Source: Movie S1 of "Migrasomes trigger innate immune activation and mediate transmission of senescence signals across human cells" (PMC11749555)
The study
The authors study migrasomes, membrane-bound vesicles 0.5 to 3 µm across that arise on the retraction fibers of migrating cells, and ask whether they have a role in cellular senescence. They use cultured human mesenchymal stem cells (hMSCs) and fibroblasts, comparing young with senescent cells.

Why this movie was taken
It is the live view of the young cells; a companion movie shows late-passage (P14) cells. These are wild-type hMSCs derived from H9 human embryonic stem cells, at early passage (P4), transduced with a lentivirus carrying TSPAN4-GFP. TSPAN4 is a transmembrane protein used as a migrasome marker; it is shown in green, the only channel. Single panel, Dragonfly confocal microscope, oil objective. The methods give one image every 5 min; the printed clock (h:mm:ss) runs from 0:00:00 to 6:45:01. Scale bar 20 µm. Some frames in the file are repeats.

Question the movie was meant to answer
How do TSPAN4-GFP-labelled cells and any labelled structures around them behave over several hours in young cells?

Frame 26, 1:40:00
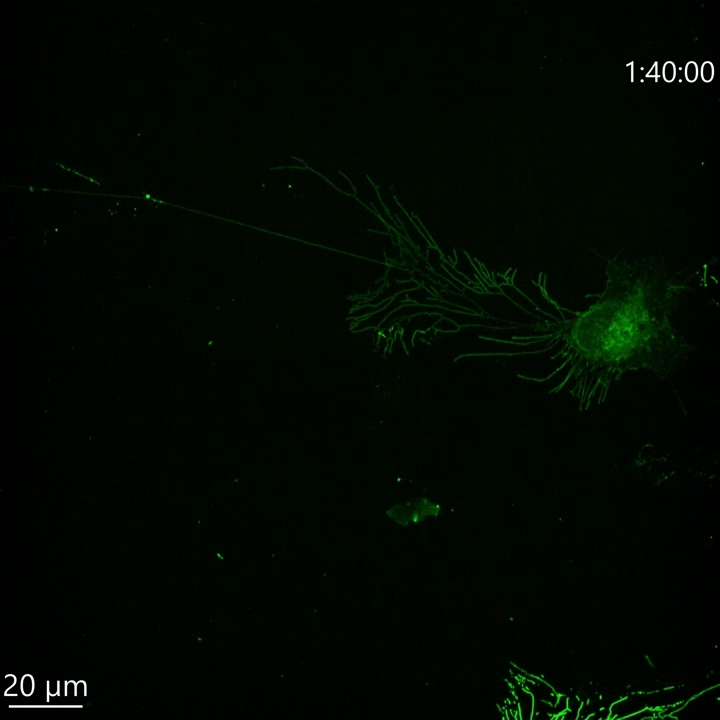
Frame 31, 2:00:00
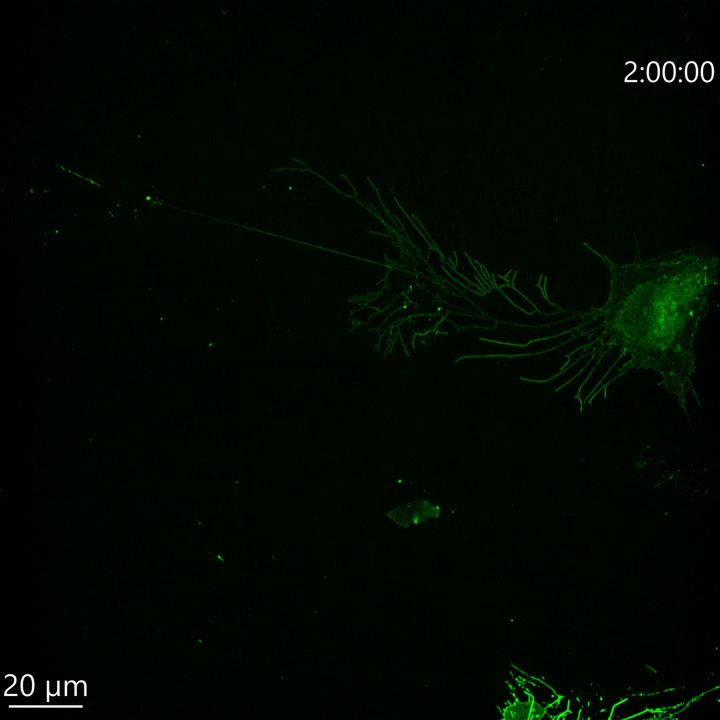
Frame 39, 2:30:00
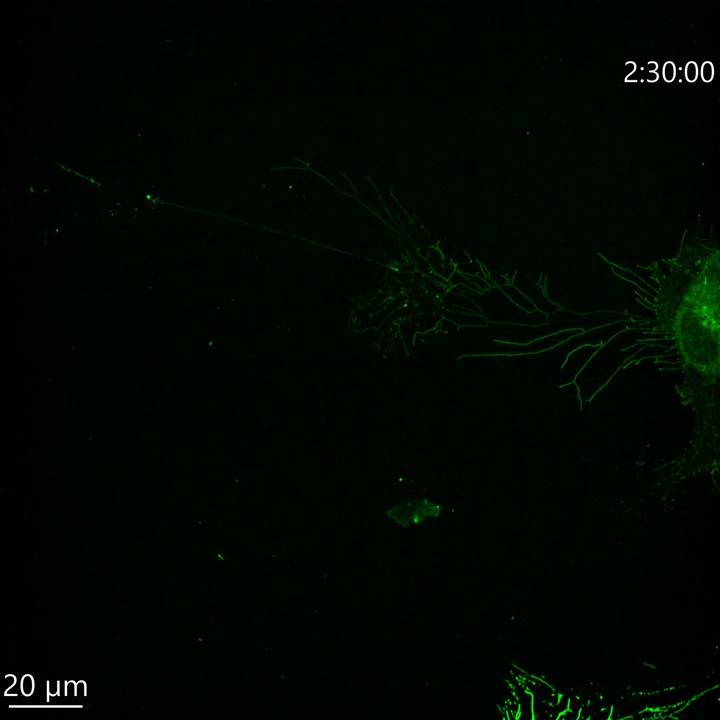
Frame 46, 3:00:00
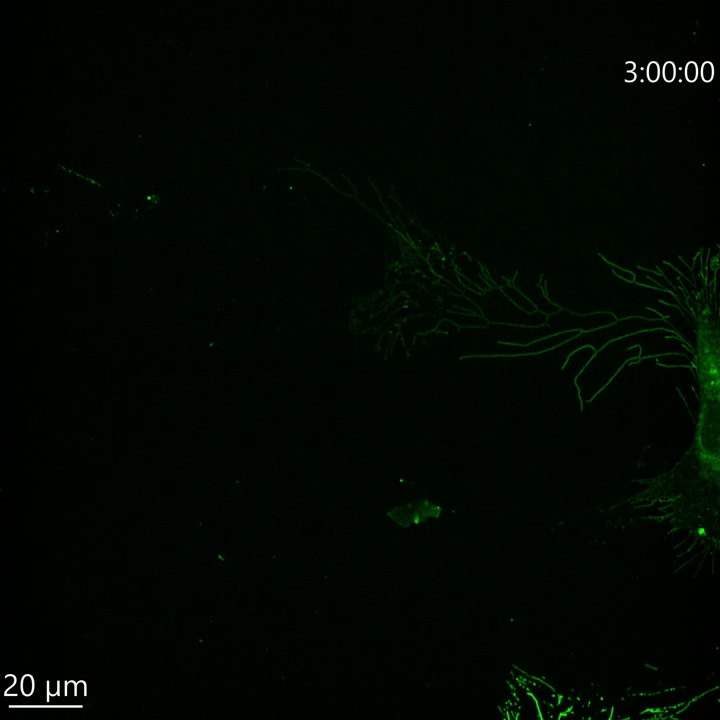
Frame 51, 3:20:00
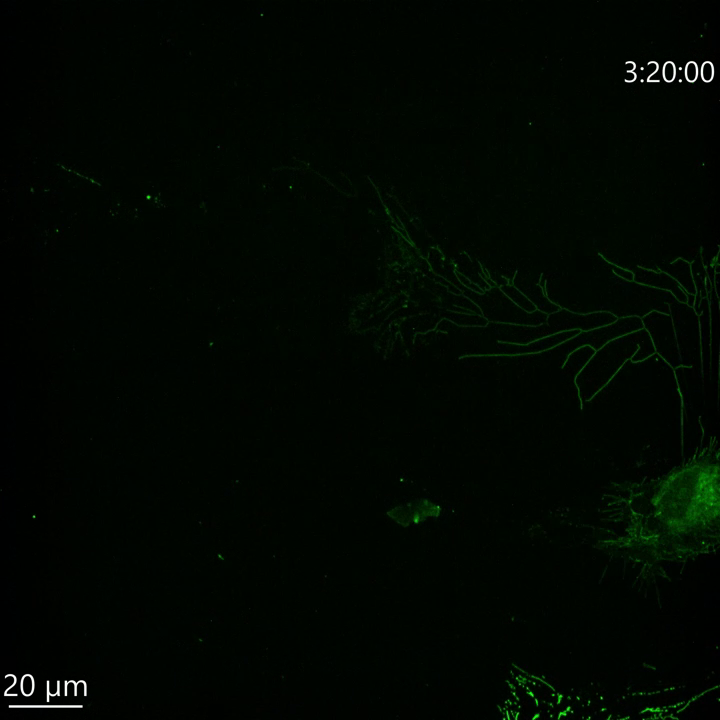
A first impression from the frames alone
An ordered damage front crosses an abandoned fiber field with no labelled cell there. Seen: fibers that had been straight and smooth kink and fragment first at the lower edge of the comb (1:40). The change then spreads upward past the tether's near end (about 2:20) to the upper arm fibers (2:30-3:20). Younger fibers a few tens of micrometres away stay continuous. My notes measured about 0.4 µm/min for the early part. Known: bleaching, spontaneous pearling or general loss of adhesion would not be expected to sweep across as a sharp local front. Inference: an unlabelled or dim cell crawls over the field and cuts, drags or engulfs the fibers. If so, neighboring cells would limit how long young-cell retraction fibers and any migrasomes last, and counts of leftover structures would measure clearance as well as production. A loss of tension passed from fiber to fiber is the main alternative.

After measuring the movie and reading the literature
A faint mover meets fibers as they break
In one young stem-cell movie, one field of abandoned membrane fibers kinks and breaks progressively from one side, starting just as a very faint moving cluster, probably an unlabelled neighbouring cell, reaches that side.

What could not be tested comes first. No brightfield or second dye was recorded with this movie, so nobody can see whether a cell sits at the front. The front appears in one fiber field, and the only comparable movie, S2, does not show it.

In that field the observation holds. As the central young stem cell moves right it leaves smooth TSPAN4-GFP fibers. At 1:40 the free tips on the comb's lower edge bunch into bright kinks, and over roughly the next hour the change moves up past the tether's near end into the upper arm. Pattern loss rises from 0% to 73% of fiber pixels between frames 25 and 40. Its order follows position (Spearman about -0.7, about 0.64 µm/min), survives removing a poor frame, and is not oldest first: later-formed blocks failed earlier. Younger fibers of the same cell are 22% changed after 230 min.

The first reader guessed at an unseen cell. The movie holds indirect support: a two-lobed cloud of very dim granules, visible from the first frame, travels up-right at about 0.37 µm/min and arrives below the comb as damage begins, 13-15 µm behind the first kinked tips. I read this as granules around the nucleus of an unlabelled cell with an invisible leading edge. It is lost among the fibers after that.

Measurements against this reading: granules are slower than the front; S2 fibers lose 81% of their pattern without any coherent front (R2 0.03), so a crossing cell is not needed for breakage in general; and the small losses in the younger field also fit a plane, so direction alone proves little. A patch at the right edge broke abruptly between frames 21 and 23, but no cloud approached it, so I do not count it. Loss of tension through the network is the main rival; it explains neither the start at free tips nor the cloud, but was not tested directly. I put an unseen cell at about 0.8. Cutting, dragging and engulfing cannot be told apart, and engulfment has no support here.

The source paper prints stills of this field in Fig. S1C, smooth at 1.5 h and dotted from 2 h, and speaks only of migrasome formation and movement. Figs 5 and S2 concern other experiments. Erasure of fibroblast tracks by following cancer cells is published with mechanism (PMC10431708). What remains is one example and a caution: dots left where fibers once ran need not be made by the departing cell alone. A membrane dye on all cells would settle it.

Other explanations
1. Tension loss passed from fiber to fiber after the parent moved on or a branch broke: 0.10. For: connected network; the tether vanishes in the same period; front speed is not well matched to the granules. Against: first change is at free lower tips while bases stay smooth; an hour is slow for release of tension (inference); does not explain the arriving cloud. Not tested directly.
2. Spontaneous pearling or breakage: 0.07. For: occurs in the bottom-right cell's fibers and widely in S2. Against: order here is by position, and opposite to oldest first (-0.50); younger fibers 22% changed at 230 min. My earlier statement that S2 breaks oldest first is withdrawn: measured, later-formed blocks again changed earlier (-0.49), though movement of fibers still attached to the cell may inflate that.
3. Labelled central cell's own protrusion: 0.02. Its masked body is 27 µm (frame 25), 45 µm (frame 26) and 34 µm (frame 29) from the damage (the threshold may include bright fibers); no labelled link to the lower edge seen.
4. Bleaching, focus, drift or codec: 0.01. Bright clumps appear, neighbours hold, shifts tolerated, result stands without frame 31.

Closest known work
Nearest, opened: PMC10431708 (Sci Adv 2023). Fibroblast tracks (also made by mesenchymal stem cells) stay on glass for days, pearl occasionally, and disappear beneath cancer cells that pinch and engulf them through clathrin and actin. Same: a following cell destroys another cell's abandoned fibers. Differs: cancer cells added on purpose and a tested uptake mechanism there; here a probable sibling cell and a visible kink-and-break front over about an hour, cause untested. Left as new: only this one example in a TSPAN4-GFP hMSC culture and the warning it gives.
PMC11473597 (opened in passages): review; detached migrasomes rupture or are engulfed by neighbours; cites retractosomes from broken-off fibers. No front in those passages.
PMC9525614 (retractosomes): not available to open; known by citation only, so overlap is unchecked.
PMC5674152: search abstract only; retraction fibers eventually break after migration.

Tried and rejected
Outlining the unseen cell by background haze: hidden by codec blocks and fibers. Integrated intensity as a sign of engulfment: old and young regions fade alike and the static control is noisy. First onset map without shift tolerance, and a younger-fiber reference taken while the cell was still there: replaced. Later bright dots (frames 60-84) as carried-off fiber pieces: they appear away from the comb and first move toward it. 'Oldest fibers fail first': measured and not so in S1 or S2. Right-edge patch as second case: no approaching cloud. Plane fit as sufficient proof of a front: the younger field gives R2 0.59 on 11 blocks, so not specific.

